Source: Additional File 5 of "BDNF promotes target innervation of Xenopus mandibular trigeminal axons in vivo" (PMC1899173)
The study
The authors ask whether neurotrophins, secreted ligands that act on neurons, have a role when axons of the mandibular trigeminal nerve reach their target, the cement gland, in frog embryos. They block translation of individual neurotrophins with injected antisense morpholinos, and examine axons and behaviour.

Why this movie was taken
It is part of a set of behaviour movies comparing uninjected, control morpholino and neurotrophin morpholino embryos. Here the embryos are Xenopus tropicalis at stage 32, injected with a morpholino against the neurotrophin NT3. For X. tropicalis, the methods give 5-8 ng of morpholino with a fluorescent dextran tracer at the one-cell stage. The view shows many whole embryos in a dish in ordinary light, with no fluorescent marker or stain reported for the movie. In the paper's behaviour test, embryos are lightly touched with an object such as forceps. The grey strip and black area around the picture are not part of the dish. No time stamp, frame interval or scale is given.

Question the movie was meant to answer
What do embryos injected with the NT3 morpholino do, if anything, when they are touched?

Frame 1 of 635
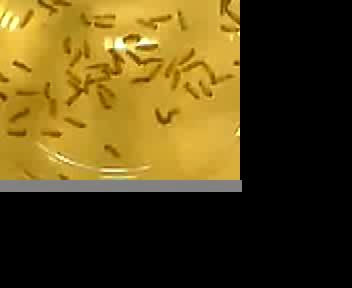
These are whole Xenopus tropicalis embryos whose young touch-to-movement circuit is about to be tested. From other work on Xenopus at about this age, trunk skin is sensed by Rohon-Beard neurons in the spinal cord and head skin by trigeminal neurons. Both feed hindbrain and spinal circuits that drive alternating contractions of the segmented trunk muscle, giving a flexion or a bout of swimming. The mandibular trigeminal branch also innervates the cement gland, the mucus-secreting organ under the head. Pulling or pressure there normally excites inhibitory hindbrain neurons, which stop swimming and keep an attached embryo quiet.

The morpholino should block NT3 translation throughout the embryo, removing a ligand that trigeminal axons may need to reach the gland. Touch tests whether sensing, central drive and muscle still work. Failure at the gland alone need not abolish swimming, because the trunk pathway could remain intact, but it could weaken the stop signal.

Here, dozens of embryos lie singly or in loose groups, facing many directions, most with straight bodies and no forceps evident. They look at rest, but one frame cannot separate rest from slow movement. A few bent outlines could be flexed bodies or overlapping neighbours, and neither the axons nor the gland can be resolved.

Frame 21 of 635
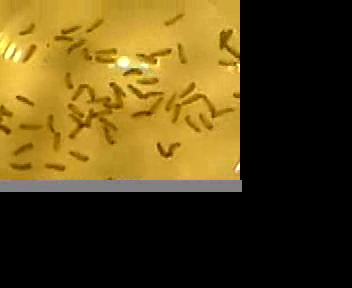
Motor output is already working in at least some embryos, though most stay quiet. In the central group, one of a close pair curls into a tight loop late in the interval, then opens out a few frames later at a new angle to its neighbour. Such brief coiling fits a strong contraction of the trunk muscle on one side, probably driven by spinal motor neurons, so NT3 knockdown has not abolished flexion in this animal. Slightly earlier, another embryo in the group changes position beside its neighbour, and a few near the far edge rearrange, either by moving themselves or by being pushed.

The rest shift together as the view or dish moves, keeping their spacing and angles, which is not swimming. The bent outlines noted earlier mostly persist, so they are static shapes or touching neighbours rather than active flexions. No forceps contact can be made out, so the curl could be spontaneous or set off by a touch or bump.

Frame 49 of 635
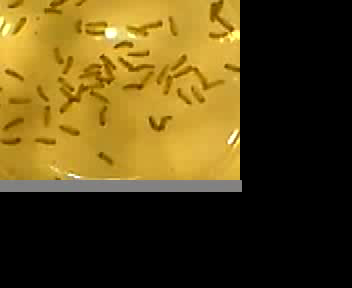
Several NT3-morpholino embryos now bend or relocate while most of their neighbours stay still, so their motor circuits and trunk muscle clearly work. In the lower central pair, one embryo bends into a tight loop, partly opens into a hook, coils again, then straightens and rests almost end to end with its unmoved neighbour. This is probably the embryo that curled earlier. The repeated coiling fits renewed bursts of spinal drive to trunk muscle rather than one twitch, though alternation between sides cannot be read at this sampling.

Nearby, the arch comes apart as one embryo swings down beside a neighbour and the other stays put, confirming that this bent outline was two touching animals. Toward the far edge, another embryo leaves its neighbours and crosses to the next group, probably by a short swim or flip. No forceps are evident, so spontaneous activity or bumping could explain these movements, and they say nothing yet about touch sensing or the gland's stop pathway.

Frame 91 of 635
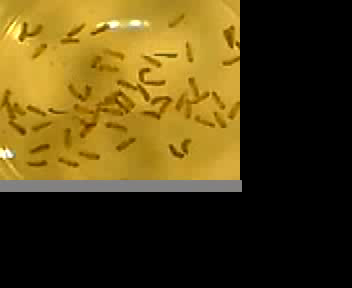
At least one NT3-morpholino embryo now holds a one-sided bend, unlike the brief coils seen earlier. Near the middle of the dish, it deepens from a shallow arch to a hook between about frames 61 and 75 and stays hooked to the end. Swimming would alternate sides, so this looks more like sustained drive to trunk muscle on one side, though repeated flexions between samples or a fixed curvature remain possible. Below the central cluster, the embryo that had been coiling bends again, into a shallow C around frames 61-73, then straightens at a new angle by 75, so its spinal circuit keeps producing contract-and-release cycles. In a separate pair in open water, a strongly hooked embryo keeps the same shape it has had since the first frame, which fits a fixed curvature or a very long contraction.

At the very end, between frames 89 and 91, the whole field shifts and touching groups loosen at the same time. A jolt to the dish or moving water explains this better than coordinated swimming. Until then the crowd had been almost still, so this calm period is the baseline before any strong stimulus.

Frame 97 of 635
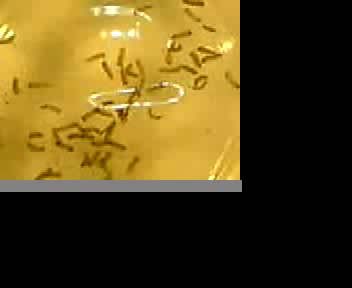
The embryos have now been strongly disturbed, and most are probably being carried by moving water rather than swimming. In a few frames almost every group breaks up and re-forms, including animals whose bodies stay straight, so stirring or a jolt explains this better than dozens of separate decisions to swim. Companion movies of uninjected, control morpholino and BDNF morpholino embryos contain the same kind of sudden disturbance with similar bright curved outlines, so this is probably the experimenter's mechanical stimulus. The outline seen here changes form within a few frames, which fits glare on a rippling surface, but a tool cannot be excluded.

Several embryos bend during the disturbance. The middle hooked animal is still bent beside a straight partner early on, curved bodies recur in pairs nearer the edge, and later one embryo or a touching pair forms a closed ring. In the companion BDNF movie, where the embryos are reported to be paralysed, nearly all bodies stay straight in the same kind of flow, so drag alone is unlikely to curl the embryos here. Collisions and water shear probably excite skin sensory neurons and drive trunk contraction, although bends also preceded the disturbance. Identities are lost in the reshuffling, so how long each bend lasts cannot be followed, and the cement gland stop pathway is not tested by itself.

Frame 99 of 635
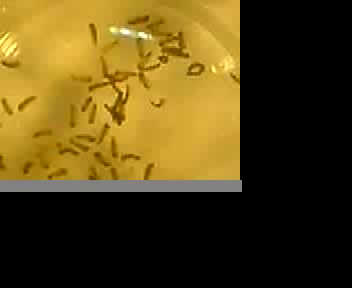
The embryos are still being carried by moving water, while a few keep their trunk muscle contracted. In two frames nearly every group is rearranged, and many straight-bodied animals are displaced and turned, some piling into a central tangle. Straight bodies moving together this way fit drag from a current better than swimming. The looped bright outline is gone, so it was more likely glare on the disturbed surface, although a tool that was lifted out is still possible.

Against this drift, a U-shaped embryo on the open side of the tangle probably matches the hooked one seen there before, so its flexion outlasted the displacement. The closed ring also persists, but its outline is nearly two body lengths, so it is more likely two curved embryos touching than one coiled animal. A smaller, tighter ring near the far group fits a single embryo in full one-sided flexion.

Water shear or collisions may be exciting skin sensory neurons, but no individual touch can be linked to a response.

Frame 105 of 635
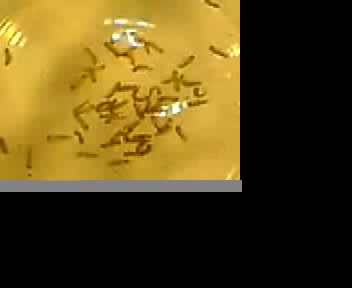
The embryos are being swept together toward the middle of the dish, most of them as passive bodies. Groups that were spread out rapidly lose their partners, and by the end most animals lie in a loose central heap with only stragglers outside. Swirled water carries sinking objects inward in just this way, so the crowding need not mean that embryos are swimming toward each other.

Against this drift, a minority still flex. A hooked animal appears in the pile early on, then a U-shaped one at its edge beside two straight neighbours, and a tight C near the same edge at the end. Straight and strongly bent embryos share the same current, so water drag alone explains the bends poorly. One-sided trunk contraction is more likely, perhaps triggered by collisions exciting skin sensory neurons. The earlier U and closed ring cannot be traced, so how long any contraction lasts remains unknown. The last two samples look alike. No touch by a tool is identifiable, and the cement gland pathway is still untested.

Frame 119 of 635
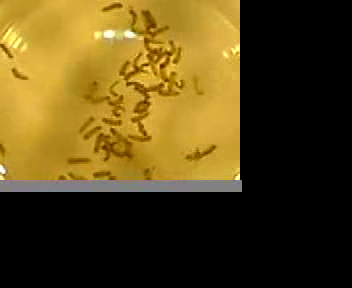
The water is settling, so the embryos' own trunk contractions can now be told apart from drift. Early on, the current still reshuffles the heap and draws it into a loose band. After that, most animals hold their places, and several flex independently beside still neighbours. In the upper heap, one embryo tightens into a deep arch and then opens. Another just below it curls its end into a hook and then relaxes, and one at the top coils into a ring and unrolls. Away from the heap, the upper member of a separated pair bends into a C and then straightens.

These are full contract-and-release cycles, so spinal drive and trunk muscle work in several NT3-morpholino embryos. They last only a few frames, unlike the slender hook beside the heap, which stays bent. The bouts may be an after-response to stirring, with skin neurons excited by collisions, but similar coils came before the disturbance. A tight hook appears late at the heap's outer edge. No tool contact is identifiable, so the gland's stop pathway remains untested.

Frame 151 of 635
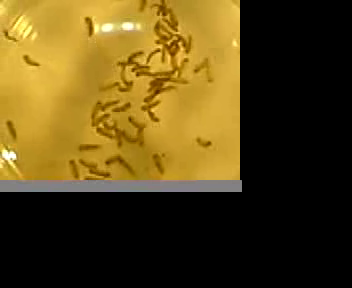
The embryos stay far more active than before the disturbance, flexing on the spot and travelling under their own power. Over 20 frames about 16% of the embryos' outlines move to new places, against 2-4% before the disturbance. In the paralysed BDNF embryos of the companion movie almost nothing moves once the water settles, so leftover eddies are a poor explanation here. From the isolated pair, one embryo leaves its partner and exits the view while nearby animals barely shift. Another detaches from a V-shaped pair, curves around open water and joins the heap above. A third, initially blurred, advances steadily away from the heap. Alternating trunk contractions are the likeliest cause, though no undulation is resolved.

Beside the heap's outer edge, one embryo coils over and over: it closes to a ring near frames 127, 133, 141 and 147 and opens to a straight or shallow shape between them. Such a repeated cycle fits renewed bursts of spinal drive to trunk muscle, probably an after-response to the disturbance, although which side contracts cannot be read. A ring below the heap resolves into two straight animals. By contrast, the slender hook and the departed swimmer's bent partner hold their curvature, so fixed shape seems more plausible for them than prolonged contraction. No single touch is visible, so stopping through the cement gland is not tested.

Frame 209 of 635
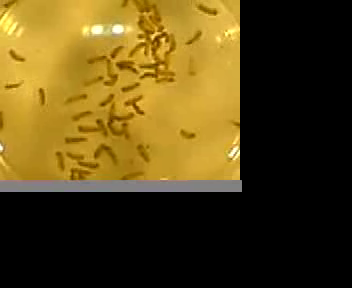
Individual NT3-morpholino embryos are now leaving the crowd under their own power, and this loosens the lower heap from within. A tight ring forms there, persists briefly and then opens. Its neighbours peel away a few at a time, ending as separate, mostly straight bodies, some well out in open water. The dense clump above also comes apart. Near the upper group, what is probably a single embryo detaches, turns and bends through open water, then comes back beside nearly unmoved companions.

Such staggered departures argue against leftover eddies and favour bouts of spinal drive to alternating trunk muscles, though the undulation itself is not resolved. Collisions within the heap may excite skin neurons and recruit further animals, or the bouts may be spontaneous. The departed swimmer's isolated partner stays curved, strengthening the case for a fixed bend. The late shift of the whole field is movement of the view or dish.

With no forceps discernible, this shows motor competence only. Whether the returning embryo stops, or touches with its cement gland, cannot be determined.

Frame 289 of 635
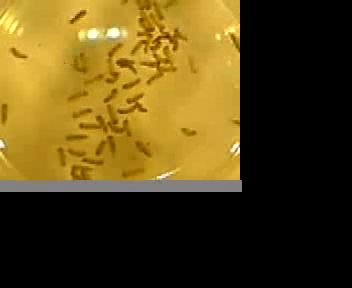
The system has split into a mostly resting majority and a few embryos that keep travelling, well after the water settled. Most of the central band barely moves, yet single embryos in the surrounding open water appear at new places and angles in every sample, some curved. Spinal drive to trunk muscle is the likeliest motor, although identities cannot be followed between samples. The crowd as a whole is still about three times as mobile as before the disturbance, with roughly a tenth of the embryos' outlines shifting over 20 frames.

One embryo at the shaded edge of the band moves differently. It swings slowly from level to steep while staying straight, which could be gentle drift, beating epidermal cilia or weak swimming. It ends beside another body in a U-shaped outline. An arch in the lower group separates into two straight animals, so it was not a flexion, while the lone bent embryo stays bent, again suggesting fixed shape.

Continued travelling is not evidence of a weak cement gland stop signal: control morpholino embryos in the companion movie also keep moving after their disturbances, and no gland contact can be seen here.

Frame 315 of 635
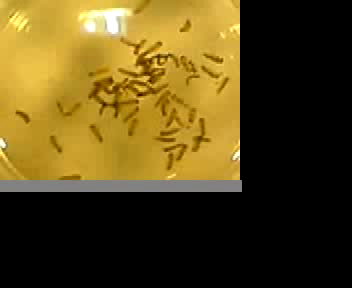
A second strong disturbance now overrides the embryos' own behaviour, sweeping resting and active animals alike. Until about frame 298 the central band holds still, while one embryo beyond it turns and bends from a straight posture, a flexion in calm water that fits spontaneous spinal drive. The band then loosens, and within a few samples nearly every group is broken up and turned, ending as a central heap with a trailing cluster. Surface glare deforms at the same time, so moving water explains this better than dozens of embryos swimming at once.

The lone bent embryo keeps its shape as the flow begins, supporting fixed curvature, before its identity is lost. A small ring in the final heap could be one fully flexed animal or touching neighbours, and a wide V outside it is long enough to be two embryos. Collisions probably stimulate skin sensory neurons, but no tool or single touch is discernible, so touch responses and the cement gland's stop signal remain untested.

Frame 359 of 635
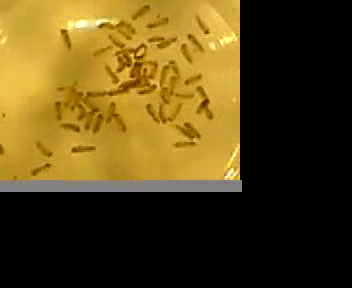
The water has largely settled, and most NT3-morpholino embryos rest while a few flex and travel. After the last reshuffling, by about frame 322, the outer groups keep their spacing, and the field's joint shifts come from the view or dish. Against this still background, bodies at the heap's lower edge change shape and spread out. One hooks below the heap and appears to join the arc beneath it, while another seems to leave that arc and end beside the lower pair. Near the dish edge, two embryos come together and separate again.

Such localized, staggered movements fit bouts of spinal drive to trunk muscle, probably recruited by neighbours bumping skin sensory neurons. On the heap's side, an embryo tightens into a C near frame 344 and then appears to open. The closed ring above persists as it elongates, so touching bodies or a maintained bend explain it better than one brief coil. No tool contact is discernible, so the gland's stop pathway remains untested.

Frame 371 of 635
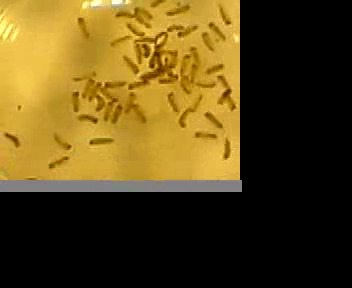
Most NT3-morpholino embryos keep resting, while a few show local trunk activity in calm water. In a pocket of the upper heap, one embryo curls into a hook by frame 363, straightens by 365, curls again at 367 to 369 and is straight at the end. Its neighbours barely shift, so this is active flexion. The repeated contract-and-release cycle fits renewed bursts of spinal drive to trunk muscle, perhaps sustained by contact with the crowd, although which side contracts cannot be read.

Near the dish edge, one of two overlapping embryos leaves its partner differently. It slides out almost straight over several samples, then turns and ends apart with a slight bend. Weak swimming or gliding on epidermal cilia could both explain this. Another embryo slips downward from between two still neighbours and bends into a hook by about 369, so trunk contraction accompanies its movement.

A C-shaped embryo in the lower heap and the closed ring both persist, unlike the brief curls. The field's joint shift is movement of the view or dish. No tool is visible, so touch responses remain untested.

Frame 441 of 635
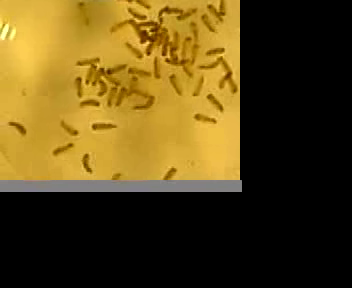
Individual NT3-morpholino embryos now travel through calm water, most likely by trunk muscle. The hooked lower member of a pair near the dish edge leaves its partner by frame 383. It follows a curved path with its body arched or hooked in most samples, partly straightening between, then slows at the lower heap by about 417 and ends as a hook against it. A second embryo slides across from the edge almost straight and stays put from about frame 418. Smooth progress could also come from epidermal cilia, but paralysed BDNF embryos of the same stage in the companion movie hardly move in calm water, so cilia alone are a less likely motor. Bouts of swimming between samples remain the simpler explanation.

In the upper heap, a nearly straight embryo swings slowly to vertical and separates, through its own movement or pushing. The long-lasting ring opens by frame 383, so it was a held bend or touching bodies that parted rather than a fixed shape, whereas the lower heap's C persists. Most other embryos hardly move, and the crowd is falling back toward the quiet state seen before the first disturbance.

Slowing at the heap could be simple obstruction; no gland contact or tool touch is discernible, so the stop pathway remains untested.

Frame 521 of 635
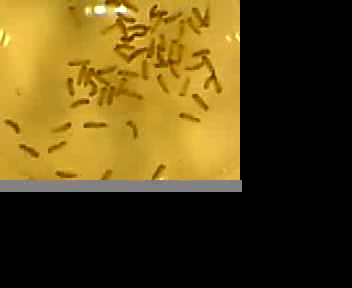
Two NT3-morpholino embryos keep travelling through calm water, and bumping into others does not hold them. The hooked embryo that had reached the lower heap straightens along it by frame 454. It then leaves and follows a curved path through open water, its body arched or bent in nearly every sample. Its pause at the heap was therefore only temporary. A second embryo moves up among resting neighbours, squeezes between two, passes a third that stays curved, and then turns away.

The changing bends along both paths fit trunk contractions that propel or steer, probably short swims between samples. Gliding on epidermal cilia could add to this, but paralysed BDNF embryos in the companion movie do not glide about in calm water, which makes it a weaker explanation. One neighbour pivots as the second traveller passes but does not leave, so it was probably pushed rather than roused to swim. The dense upper tangle also loosens gradually, while the lower heap's C persists.

Most other embryos rest. Continued travel after contact could reflect contact elsewhere on the body, too gentle a contact, or a weak gland stop signal; which body part touched cannot be seen. No tool is visible.

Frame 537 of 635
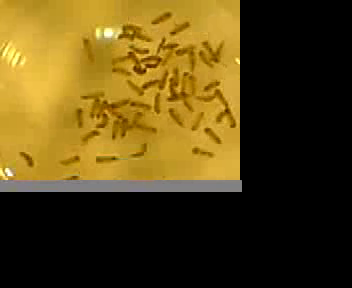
Most NT3-morpholino embryos rest in calm water, while a few turn, flex or drift into contact. The traveller in the open water below the heaps, hooked at the start, is nearly straight by frame 529. It is bent again by 532, now at its opposite end, and closes into a J. It shifts only about half a body length as it does so, which fits trunk muscle contraction turning a body that may also be gliding on cilia.

Nearby, one embryo swings from sloped to level and reaches its neighbour by 529, and they still touch at 532. The view then shifts and it is lost, so whether contact stopped it is unknown. In the upper heap, one arm of a V-shaped trio slides away between 532 and 537, and beside it a tight cup appears, probably a new coil, though overlap is possible.

A curved embryo near the open edge holds its bend throughout, suggesting fixed shape. With no tool visible, touch responses and the gland's stop pathway remain untested.

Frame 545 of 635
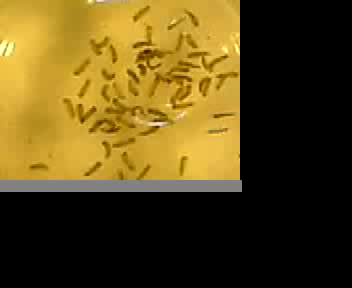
A third strong disturbance sets in, and moving water again overrides most of the embryos' own behaviour. By frame 540 several straight, well-separated embryos around the crowd have turned the same way while staying near their places, which fits a starting swirl better than separate decisions to swim. By 544 nearly every group is broken up and spread into new clusters. A bright curved streak appears over the lower crowd and could be a tool or a rippled surface, so contact is unproven.

Some trunk contraction occurs within this flow. The tight cup in the upper heap becomes a compact C by 540, and a straight body beside it seems to bend into a U. What are probably the same two embryos remain bent side by side at 544, while straight animals drift around them. Collisions or shear may excite skin sensory neurons and prolong one-sided spinal drive, but the cup preceded the swirl. Frames 544 and 545 look alike, so recovery cannot be judged, and the gland's stop pathway remains untested.

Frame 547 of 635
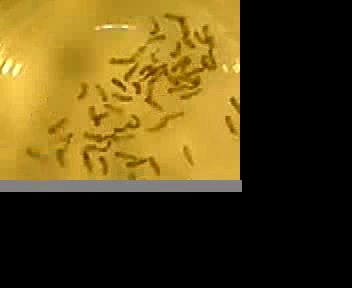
Moving water still carries most NT3-morpholino embryos, so their new positions say little about motor output. Within two frames nearly every group is rearranged, and the crowd stretches into a slanting band with a dense upper heap and a looser lower group. Many bodies remain straight while turning, which fits drag better than dozens of embryos starting to swim together. The view or dish has also shifted, adding to the apparent displacement.

A few embryos may still be contracting trunk muscle on one side: one forms a hook in the lower group, and a small cup or ring lies at the heap's outer edge, though touching bodies could make that outline. Neither can be matched securely to the bent pair seen before, so persistence is unknown. The streak over the lower crowd has gone, which fits a passing ripple or a withdrawn tool. Touch responses and the cement gland's stop pathway remain untested.

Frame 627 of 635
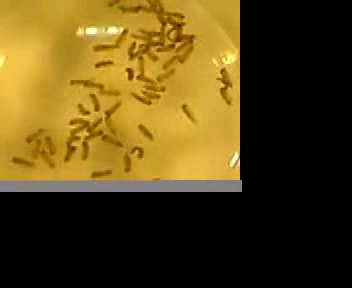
The water has settled again, and NT3-morpholino embryos return to the earlier state: most rest while a few flex or travel. By frame 560 the new groups have formed, and the outlying cluster of five then barely changes. In the lower group one embryo coils repeatedly rather than once: a tight ring at 555-561 opens, curls return near 567, 573 and 579-583, and the last one unrolls gradually by about 595. This fits renewed bursts of spinal drive to trunk muscle after the disturbance. Its neighbours then spread apart, and a hooked embryo beside a resting straight one, possibly the same animal, closes and opens again between 607 and 627.

Below the upper heap, two embryos join a third and come to lie almost parallel, through weak swimming or gliding. A short, strongly bent embryo turns but keeps its curve from about 587 onward, through sustained contraction or fixed shape. Late on, one embryo crosses open water, bending on the way, and ends at the tip of the chain between the heaps. Another leaves the upper heap, reaches a pair near the dish edge and bends sharply against it. Movement therefore recovers after each disturbance, but no tool touch is discernible, so the gland's stop pathway remains unresolved.

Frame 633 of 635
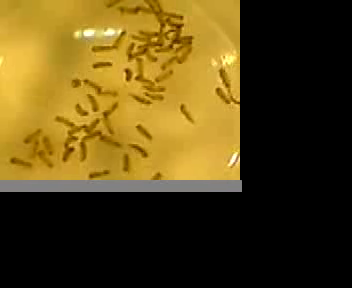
Trunk muscle contracts in one NT3-morpholino embryo while it relaxes in another, both in calm water with mostly still neighbours. At the end of the chain between the heaps, the embryo that had just arrived there is straight at 627, kinks away from its partner by about 629 and is a compact ball by 631. It is still compact at 633, which fits a full one-sided flexion, though a body tipped end-on would look similar. Meanwhile the hooked embryo beside the straight one opens to an L by about 629 and a shallow arch by 631, another release in its run of repeated flexions, so its bend was contraction, not fixed shape.

In the lower group, an almost straight embryo swings and slides outward over several frames, fitting weak swimming or ciliary gliding. By contrast, the short bent embryo below the upper heap stays curved. Near the dish edge, the embryo that had come to the pair slips along it and out beyond, where it appears as a slender dark curve, and the pair separates as it passes. This looks like a moving animal rather than a tool. With no touch on a single embryo visible, the gland's stop pathway remains unresolved.

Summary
In Xenopus tadpoles, other work shows that skin sensory neurons excite hindbrain and spinal circuits, which drive trunk muscle, while pressure on the head excites trigeminal neurons and inhibitory hindbrain neurons that stop swimming (PMC8699619). Here the NT3-morpholino embryos mostly rest at first, and then some flex and travel. No frame interval is given, so times are frame numbers.

Before any strong disturbance the crowd is nearly still, though one embryo coils and reopens repeatedly (17-49). Moving water sweeps nearly all embryos at about 91-113, 299-323 and 537-555, carrying many straight bodies passively while others curl. After each sweep the embryos are more active than before the first one: 2-4% of their outlines move over 20 frames at the start, but 16% after the first sweep, about 18% after the second and 8-12% after the third. This activity falls after the first sweep, and by 411-521 has dropped mostly to 3-7%, with brief rises. It includes repeated coiling by single embryos (127-147, 363-369, 555-595) and embryos leaving groups and crossing open water (119-289, 371-521). Motor drive and trunk muscle therefore work in at least a substantial minority throughout, although the axons and cement gland are never resolved.

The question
NT3-morpholino embryos probably respond to mechanical stimulation, by coiling and swimming. No forceps touch on one embryo can be seen, but the three sudden disturbances are probably the stimulus, because the companion movies contain them too. Uninjected and control morpholino embryos, reported to respond normally, also curl during theirs and are generally more mobile soon afterwards. BDNF morpholino embryos, reported to be paralysed, are swept about with nearly all bodies straight, and after the first sweep almost none move once the water settles. The NT3 embryos resemble the first two groups and not the BDNF group, so their bending and travelling are active, and NT3 knockdown has not caused general paralysis.

Limits remain. Each movie is one dish, knockdown cannot be checked, a coil also occurred before the first disturbance, and stirring stimulates whole bodies rather than the cement gland. The bright streaks (97, 545) are probably surface glare, since similar ones appear in the other movies, and the dark curve near the dish edge (633) is an embryo. Whether cement gland stopping is altered cannot be judged.

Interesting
First, the activity outlasts the moving water and fades over roughly a hundred frames or more. The stimulus may set off repeated motor bouts, or collisions in the heap may keep exciting skin neurons. Confidence is moderate. Stimulating single isolated embryos would separate these; if collisions matter, isolated embryos should quiet sooner.

Second, single embryos coil several times in succession, with one closing to a ring four times in about 20 frames (127-147), while a few others hold one bend for a hundred frames or more. Repeated coils probably reflect bursts of spinal drive; lasting bends could be fixed curvature from injection or development. Confidence is moderate that both kinds exist, low on cause. Anaesthesia should abolish contraction but not fixed curvature.

Third, a few embryos travel smoothly for long periods and move on after bumping others (371-521). Epidermal cilia could contribute, but the near-stillness of paralysed BDNF embryos argues that muscle is the main motor. Moving on after contact need not mean a weak gland stop signal, because control morpholino embryos also keep moving. Confidence is low to moderate. Pressing the gland directly during swimming, in NT3-morpholino, control and NT3-rescued embryos with trigeminal axons labelled, would test it.

